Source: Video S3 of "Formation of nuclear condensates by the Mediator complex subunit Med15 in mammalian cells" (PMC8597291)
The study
The authors examine where Med15, a tail-module subunit of the Mediator transcription coactivator complex, is located in the nuclei of cultured mouse and human cells. They use immunostaining, live imaging of fluorescently tagged Med15, photobleaching, drug treatment and truncated or mutated proteins to study how its distribution arises and is regulated.

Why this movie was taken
It is part of the basic description of Med15 dynamics in living cells. It shows one T24 cell (human urinary bladder cancer line) transfected with GFP-Med15; green is the GFP-tagged protein, the only marker. No drug or other treatment is mentioned for this movie. Single panel, fluorescence only. The general live-imaging methods describe a wide-field microscope with a 60x oil objective and 1.5x magnifier, at 37 °C. One frame every 10 s; the printed clock (mm:ss) runs from 00:00 to 19:40. No scale bar is visible in the first and last frames.

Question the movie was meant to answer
How is GFP-Med15 distributed within the nucleus of a living cell, and does that pattern change over minutes, and if so how?

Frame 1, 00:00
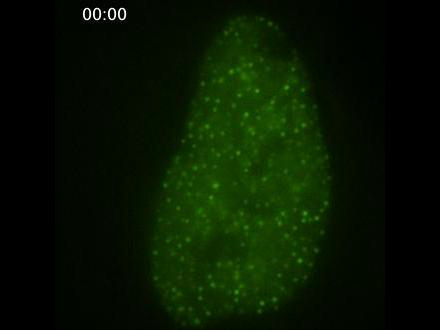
Mediator carries signals from DNA-bound transcription factors to RNA polymerase II, and Med15 sits in its tail module, where many activators dock. Med15 also has a long glutamine-rich stretch, a kind of sequence that in other transcription proteins favours weak, multivalent self-association. Other Mediator subunits, notably Med1, are known to gather in clusters or condensates at active enhancers. This movie asks how Med15 is partitioned in one living T24 nucleus, and whether its assemblies persist, move, merge or exchange over minutes.

At the start, GFP-Med15 is almost entirely nuclear, so its signal outlines the elongated nucleus while the cytoplasm stays nearly dark. The protein occupies two states: a diffuse nucleoplasmic pool, and perhaps a couple of hundred small foci spread through the nucleus and out to its edge, with no single dominant body. The foci differ in brightness, though wide-field focus contributes to that, and most are probably too near the resolution limit for their true size to be judged. A few regions with little signal and few foci, including a large one in the broader half, are probably nucleoli, where polymerase I works. One frame cannot show whether the foci are liquid condensates, chromatin-bound clusters or partly a product of overexpression.

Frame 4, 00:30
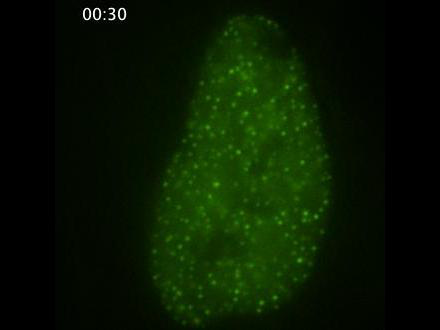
Med15 foci hold their places over these 30 s, so each is an assembly lasting at least tens of seconds rather than a chance crowding of molecules. Nearly all can be matched one to one, including the bright one near mid-nucleus and the small cluster near one side of the broader half. They typically shift by about a quarter of a focus width, in slightly different directions, without directed travel or a clear merger.

Freely diffusing bodies this small would probably wander further between 10 s frames, so the foci are probably confined, either tethered to chromatin or caged by it. A few brighten or dim individually, but small axial movements in wide-field could do this as easily as gain or loss of Med15. The nuclear signal as a whole rises by several per cent, but foci and diffuse pool rise together, so this is not Med15 moving from one state to the other. The probable nucleoli look unchanged. A stable focus could still be exchanging molecules quickly with the pool, which only photobleaching would reveal.

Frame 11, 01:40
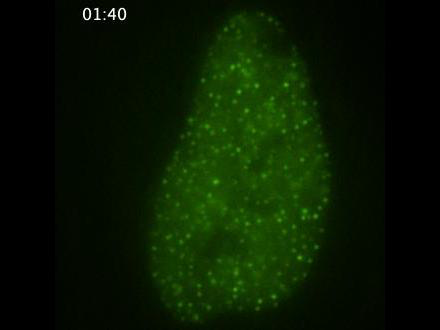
The Med15 foci keep their neighbours for another 70 s, which strengthens the case that they are confined, probably by attachment to chromatin or by its mesh. The bright mid-nuclear focus and the tight group near the side of the broader half are both still recognisable. Most foci shift together toward the narrow end by rather more than half a focus width, so much of their apparent motion is probably the nucleus or the stage moving. One flank of the broad end shifts about twice as far as the other, which hints at slight nuclear deformation.

Once this shared shift is discounted, individual foci move by well under a focus width relative to their neighbours. Their spread grows more slowly with time than free diffusion would give, as expected for bodies held in a polymer mesh, although it is too early to say whether it reaches a limit. I can identify no clear fusion, splitting or growth, and the diffuse pool and probable nucleoli persist. Weak foci come and go between frames, but focus changes could explain that, so assembly and disassembly remain unproven.

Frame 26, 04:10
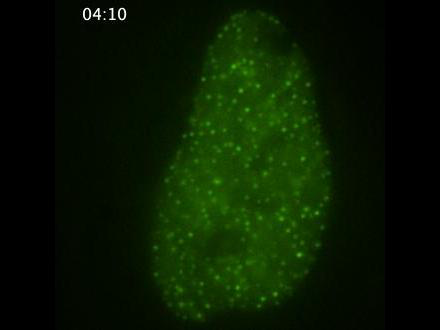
Med15 foci keep their arrangement for another two and a half minutes, so their attachment or caging lasts for minutes. The mid-nuclear focus, its bright neighbours toward the narrow end and the group near the side of the broader half remain matchable, with similar spacing. Chromatin loci in other interphase cells also move locally within small domains over minutes, which fits foci riding on chromatin but does not prove it.

The nucleus itself probably deforms slightly: foci in the broad end shift toward the narrow end more than those near the tip. Stage drift alone would move all foci equally, so this strengthens the earlier hint of deformation.

The mid-nuclear focus now looks weaker and broader, while some faint foci become visible elsewhere. Local Med15 loss and gain could explain this, but so could axial movement. I see no clear merger or coarsening; the diffuse pool and probable nucleoli persist.

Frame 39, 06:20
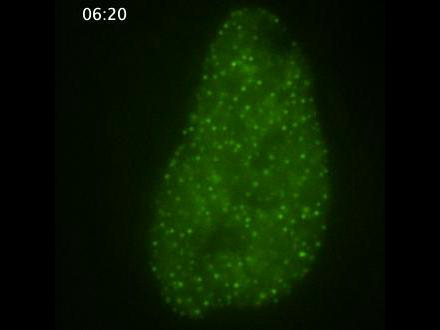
Med15 foci remain confined through another two minutes, and most of the pattern can still be matched, including the group at the side of the broader half and the chain of foci across mid-nucleus. One flank of the broader half shifts toward the narrow end by nearly a focus width while the opposite flank barely moves, so the nucleus is probably rotating slightly as well as deforming. This carries the foci along, as expected if they are held by chromatin.

The broad mid-nuclear focus stays distinct for most of the interval, then fades late into a diffuse patch, while a sharp focus beside it persists. A focus shift of the whole nucleus would probably blur both. Its peak falls but the total signal around it falls little, so its Med15 has mostly spread out in the image rather than left: either this site moved axially on its own or the assembly loosened. Near the edge of the broader half, a bright focus that was compact and round moves about half its own width outward and becomes slightly elongated. It may be two close foci or one body being drawn out, and I cannot confirm a fusion. The nucleoplasmic pool and probable nucleoli persist.

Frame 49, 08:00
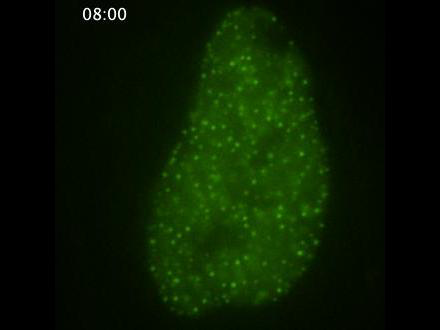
Med15 foci stay confined for a further 100 s, though a few change individually against the stable pattern. The bright foci in the narrow half, most of the group at the side of the broader half and most mid-nuclear foci can still be matched. Most shift together by about half a focus width, by slightly different amounts, consistent with continued slight movement and deformation of the nucleus.

In the narrow half near the waist, one of the brighter compact foci spreads into a hazy patch over about a minute, while several neighbours stay distinct. The brightest member of the group beside the broader half also becomes hazy, leaving the focus next to it sharp. Around the waist site the total signal does not fall, so Med15 is probably not lost there; the assembly may be loosening, or its chromatin may be moving out of focus. The nuclear signal as a whole does not fade, so bleaching is not the cause.

The bright focus near the edge of the broader half stays bright and becomes a little more elongated, so it shows no sign of rounding up. Nothing coarsens across the nucleus, and the diffuse pool and probable nucleoli persist.

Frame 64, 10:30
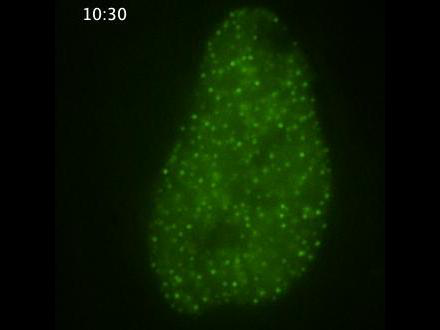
Med15 foci stay confined for another two and a half minutes, so much of the pattern can still be matched, including the bright foci in the narrow half, the pairs deep in the broader half and the group at its side. One flank of the broader half again creeps toward the narrow end while the other hardly moves. This fits a slight nuclear rotation of about half a degree, with the foci carried along by the chromatin around them.

A few foci change individually. At the nuclear edge near the waist, a hazy patch sharpens into a bright focus late in the interval, the reverse of the earlier spreading and dimming. Near mid-nucleus, another focus fades while its neighbour stays sharp. Med15 may be gathering at one site and leaving another, but blurring and sharpening are also what chromatin moving through focus would give.

The elongated focus near the edge of the broader half becomes nearly round again from about 09:20. A droplet relaxing after fusion would do this, but so would two foci coming to overlap along the line of sight, and its brightness does not change clearly. Elsewhere I see no sign of fusion or coarsening, so large-scale merging is not occurring on this timescale. The diffuse pool and probable nucleoli persist.

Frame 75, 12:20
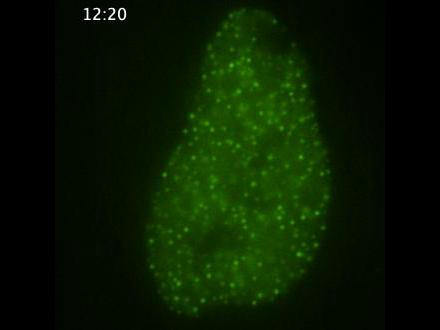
Med15 foci stay confined for nearly two more minutes: the groups and pairs in the broader half and most bright foci in the narrow half keep their neighbours. The whole field of foci now shifts toward the broad end by nearly half a focus width, by similar amounts on both flanks and at the tip. This is mostly a shared drift of the nucleus or stage, with almost no added turn, which weakens the earlier suggestion of steady, one-way rotation.

Local change continues within that framework. The recently sharpened focus at the waist edge is strongest early in the interval, then becomes weaker and broader, while a nearby edge focus moves slightly inward. In the group beside the broader half, the hazy member sharpens into a bright focus again by about 11:50 and then starts to fade, at the same place among the same neighbours. In the narrow half, a hazy patch resolves into several faint foci. Loss and return of a focus at one site means the site outlasts its sharp appearance. Either a stable assembly moves through focus, or chromatin there repeatedly gathers Med15.

I can identify no clear fusion or overall coarsening. The diffuse pool and probable nucleoli persist, so the two-state distribution stays stable even as individual foci fluctuate.

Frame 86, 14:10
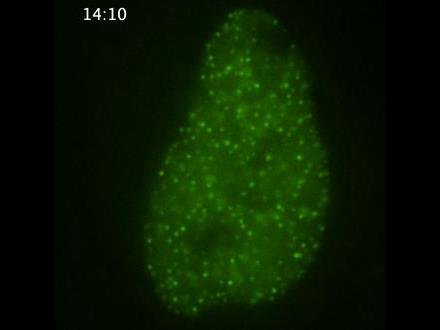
Med15 foci stay confined for nearly two more minutes, and the nucleus carries them along. Foci in the broad half creep gradually sideways, by over half a focus width on one flank and less on the other, while those at the narrow tip hardly move. This again fits slight pivoting or bending of the nucleus rather than stage drift. The chain across mid-nucleus, the row of three beside the large probable nucleolus and most bright edge foci keep their order, as expected if chromatin holds or cages them.

The bright focus near the edge of the broader half, nearly round about four minutes ago, draws out steadily until it is about one and a half times as long as wide, with little change in total signal. That argues against a completed fusion. It could be one body beginning to split, or two foci that overlapped along the line of sight moving apart. At mid-nucleus, a hazy patch becomes more distinct without resolving into a sharp focus, through local Med15 gain or axial movement.

I see no clear coarsening, and the diffuse pool persists; any exchange between it and the foci remains invisible here.

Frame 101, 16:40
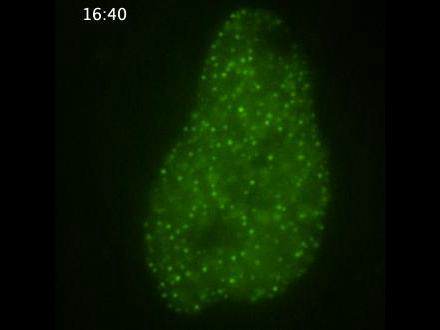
Med15 foci remain confined for another two and a half minutes, while the nucleus around them distorts slightly. Foci along one flank, from the narrow half to the waist, creep inward by over half a focus width, whereas those on the opposite flank move much less. This unequal shift fits slight nuclear deformation carrying chromatin-held foci along, and their neighbours mostly stay the same.

The bright focus near the edge of the broader half now resolves into two touching lobes of similar brightness, clearest around 15:00 to 16:10 and about one focus width apart. It began the movie as a single compact spot, so this is the best candidate for a splitting event, although two foci at different depths could separate in the same way.

In the narrow half near the waist, a hazy patch becomes one of the brightest compact foci within the first minute, softens slightly, then is strongest at the end. This is about where a bright focus turned hazy around 07:00, so it is probably the same site recovering. A bright focus nearby, nearer the narrow tip, weakens, so refocusing of the whole nucleus is an unlikely cause. Total signal around the recovering site rises by roughly a third, which favours some Med15 gathering there, though a focus returning to the focal plane remains possible. No neighbour visibly merges into it. The diffuse pool and probable nucleoli persist.

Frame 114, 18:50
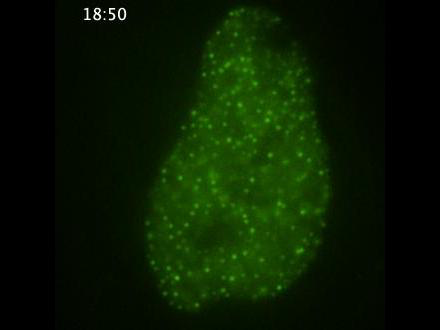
Med15 foci remain confined for another two minutes and still move with their surroundings. Most shift toward the narrow tip by about half a focus width, as do those along one flank of the broader half, which also edge outward; foci deep in the broader half and along its other flank move about half as far. The nucleus shows almost no net stretch, so it is probably drifting and turning by about half a degree, opposite to its recent turns. The foci keep their neighbours as expected if chromatin holds them.

The focus that had become one of the brightest near the waist stays strong for about 50 s, then weakens but remains recognisable in the same local arrangement. Its rise and fall without dispersal suggest a lasting assembly whose Med15 content or depth fluctuates. Meanwhile, a weak focus at the nearby nuclear edge brightens over the first minute and stays distinct, so whole-nucleus refocusing alone is unlikely; local tilt or Med15 gain remain possible.

The two-lobed focus near the broad edge stays joined and has not rounded up, so its halves have neither fused again nor moved clear of each other. I see no coarsening, and the diffuse pool and probable nucleoli persist.

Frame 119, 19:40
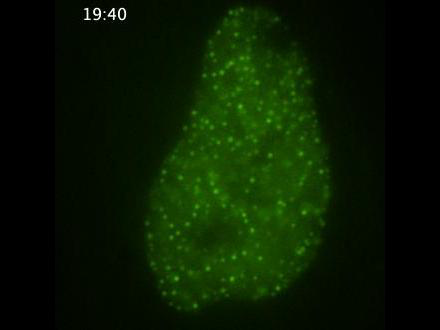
Med15 foci remain confined to the end of the movie, moving by about a quarter of a focus width over these 50 s while nearly all keep their neighbours. Local signal still fluctuates: in the chain across mid-nucleus, one focus becomes clearer and brighter, while a bright focus near the flank of the narrow half weakens. The nucleus as a whole does not dim, so bleaching is not involved, but local Med15 exchange and movement through focus remain inseparable.

The two-lobed focus near the broad edge is still drawn out, nearly twice as long as wide. It was compact and round at the start, so it has gone the opposite way from fusion.

Across nearly 20 minutes, then, Med15 keeps a diffuse pool alongside many small foci, with no lasting fusion and no coarsening. About half of the bright early foci can be followed without a break to the end. Their spread relative to their neighbours grows far less than free diffusion would give, so chromatin probably tethers or cages them. That does not rule out condensates, because confined droplets would rarely meet, and molecules could still exchange rapidly within this stable pattern.

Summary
Med15 links DNA-bound activators to the rest of Mediator, and so to RNA polymerase II. In this T24 cell, GFP-Med15 is almost entirely nuclear. It divides between a diffuse pool and somewhat over two hundred small foci, and is sparse in regions that are probably nucleoli (00:00). The number of foci and their share of the nuclear signal hardly change by 19:40. Of the bright foci present at 01:40, most are still followed at 06:20 and about half to the end. Relative to their neighbours they spread by about a quarter of a focus width in 10 s and only about two thirds in 15 minutes. Free diffusion with the same short steps would carry them well beyond a focus width, so chromatin probably tethers or cages them. Chromosome loci in human cells show similar slowed, subdiffusive motion (PMC10022681).

The nucleus also drifts and turns slightly, and shortens a little, carrying groups of foci together by unequal amounts. Individual foci change against this stable layout. A bright mid-nuclear focus becomes a hazy patch by 06:20. A focus near the waist turns hazy around 07:00, and a bright compact focus is back at about the same place from about 14:40. A focus beside the broader half fades by 08:00, sharpens by about 11:50 and fades again. One compact focus near the broad edge draws out into two touching lobes, clearest around 15:00 to 16:10. These changes could be Med15 gain, loss or rearrangement, or movement through the focal plane. No lasting fusion or coarsening appears.

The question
Within the nucleus, GFP-Med15 forms many small, dispersed foci in a diffuse nucleoplasmic pool, with little signal in the probable nucleoli. The overall pattern is stable over minutes: foci make small, confined movements, drift with the nucleus and change individually in brightness, sharpness or shape. The movie answers the distribution question clearly (00:00 and 19:40) and the dynamics question partly. Frames from 00:00 to 04:10 show persistence best; 08:00, 12:20 and 16:40 show sites that blur, recover or divide within a preserved layout. In another T24 cell from the same study, filmed because its foci fuse, a bright irregular patch ends as one larger, brighter round focus; nothing here reaches that state. One optical plane of one transfected cell cannot separate assembly from axial movement, reveal molecular exchange, establish liquid behaviour or exclude effects of overexpression.

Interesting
1. A focus may split. The bright focus near the broad edge is round at the start, elongates from about 06:00, is briefly round near 10:00, and by 16:00 has two lobes about one focus width apart that stay joined to the end. Chromatin could be pulling one assembly apart, and simulations suggest that a chromatin network resists droplets merging (PMC8613291). Two foci at different depths could look the same. Confidence is high that the shape changes, low on the cause. Super-resolution volumes with a labelled chromatin locus, before and after chromatin is loosened, would test this.

2. Some foci line up in rows, in the narrow half (10:30, 19:40) and beside the large probable nucleolus (19:40). They may follow chromatin fibres or nucleolar borders, but with so many foci some rows will arise by chance. Confidence is low. Three-dimensional imaging with DNA and nucleolar markers, compared with randomised positions, would test it.

3. Sites can lose a sharp focus and regain it minutes later (08:00 and 12:20 beside the broader half; 08:00 and 16:40 near the waist). When the waist focus blurred, the total signal around it did not fall, which suggests spreading or defocus rather than loss; on its return the signal rose by about a third, which suggests some recruitment. Confidence is low, because depth changes and neighbouring foci contribute. Fast volumetric imaging of endogenously tagged Med15 with a nascent-RNA reporter would separate these and test any link to transcription.

